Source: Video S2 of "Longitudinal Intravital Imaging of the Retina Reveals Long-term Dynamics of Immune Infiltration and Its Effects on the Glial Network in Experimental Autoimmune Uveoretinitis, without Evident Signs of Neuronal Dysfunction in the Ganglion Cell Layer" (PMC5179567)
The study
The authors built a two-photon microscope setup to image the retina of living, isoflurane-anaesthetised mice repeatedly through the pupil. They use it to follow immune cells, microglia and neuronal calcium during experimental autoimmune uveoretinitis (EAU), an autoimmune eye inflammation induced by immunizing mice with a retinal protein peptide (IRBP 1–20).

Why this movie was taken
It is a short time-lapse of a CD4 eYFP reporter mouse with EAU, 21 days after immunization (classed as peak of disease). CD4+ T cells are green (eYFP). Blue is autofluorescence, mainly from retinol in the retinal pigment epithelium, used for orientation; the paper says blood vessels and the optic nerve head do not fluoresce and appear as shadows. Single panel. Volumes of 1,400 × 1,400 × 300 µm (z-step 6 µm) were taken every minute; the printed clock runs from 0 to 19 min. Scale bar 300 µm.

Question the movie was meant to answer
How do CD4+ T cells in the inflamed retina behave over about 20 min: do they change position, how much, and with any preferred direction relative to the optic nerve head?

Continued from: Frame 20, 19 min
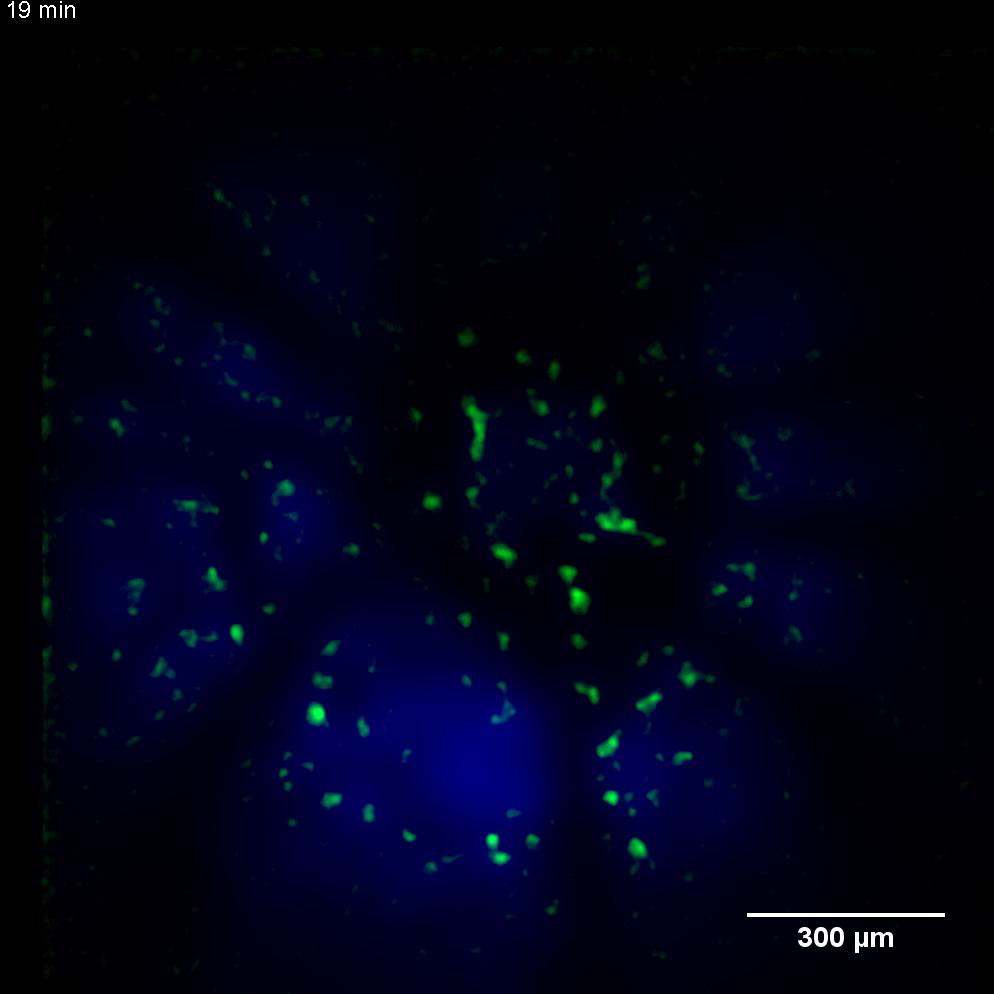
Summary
In EAU, primed CD4+ T cells cross the failing blood–retina barrier; local antigen recognition is needed to reactivate them [PMC5516361]. Here, at day 21, more than a hundred eYFP profiles already occupy the retina at 0 min, more than twice as dense in and around the optic nerve head as farther out. Through 19 min, most bright cells hold position while changing shape: rounded cells near the nerve head end within roughly 3–15 µm of where they began, of which about 7 µm is a creep shared by that region. Farther out, cells extend, withdraw and bend, probably by actomyosin remodelling without sustained traction. The large cluster splits into lobes (5 and 14 min), re-forms and is bridged to a small neighbour by 19 min. Cells along the curved string join and separate repeatedly, and a rounded cell joins its upper end by 7 min. Some cells brighten or fade in place. Adhesion or antigen contact may restrain them, but neither is labelled.

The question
The bright CD4+ T cells mostly stay put while reshaping. Cells followed for 15 min or more end a median of about 10 µm, and at most about 24 µm, from their start, averaging about 1 µm per minute or less. Apparent shifts between scans are larger, about 3 µm, because bodies reshape back and forth. Effector T cells in meninges inflamed by spinal cord autoimmunity average about 4–5 µm per minute [PMC6813462]. Near the nerve head, 24 of 26 initial profiles still have a profile at the same place at 19 min, and in the lower outer retina 26 of 31, against about a third or a quarter expected by chance. No direction relative to the nerve head emerges: radial movement averages −0.05 ± 0.08 µm per minute (mean ± standard error), where a drift of 0.5 µm per minute would have been detected. The movie answers this partly. Depth is not resolved, minute-spaced scans could miss fast excursions, and dim or crowded cells cannot be tracked. The view has been aligned to the tissue while the scanned window slid about 70 µm along each axis, and the upper retina loses about half its autofluorescence, so cells lost there say little about migration.

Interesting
1. Some cells appear or vanish beside stationary neighbours. In the lower retina, bodies faint or barely visible at 0–2 min are bright by 5 min; at least two persist and one fades again by 18 min. Another bright cell dims by 11 min and is lost by 14 min. This could be movement through depth, arrival from vessels or changed signal. Confidence is high for the change, low for the cause. Test: depth-resolved tracking with a vessel dye.

2. The curved string changes from a thin, extended chain at 0 min to a thick upper stretch with sparse lower beads by 14–19 min. Its upper half brightens while its lower half dims to about half, and a rounded neighbour shifts about 15 µm into the upper end. Cells may crawl along a vessel wall. Confidence is moderate for redistribution, low for crawling. Test: vessel labelling, sparse cell labelling and integrin blockade.

3. A small body comes and goes in the gap between the large cluster and the same neighbour, up to 11 min and again at 17 min, and a continuous bridge joins them at 19 min. This could be a repeated contact route, perhaps around an antigen-presenting cell. Confidence is moderate for the recurrence, low for contact. Test: image CD11c or microglial reporters and T-cell calcium together.

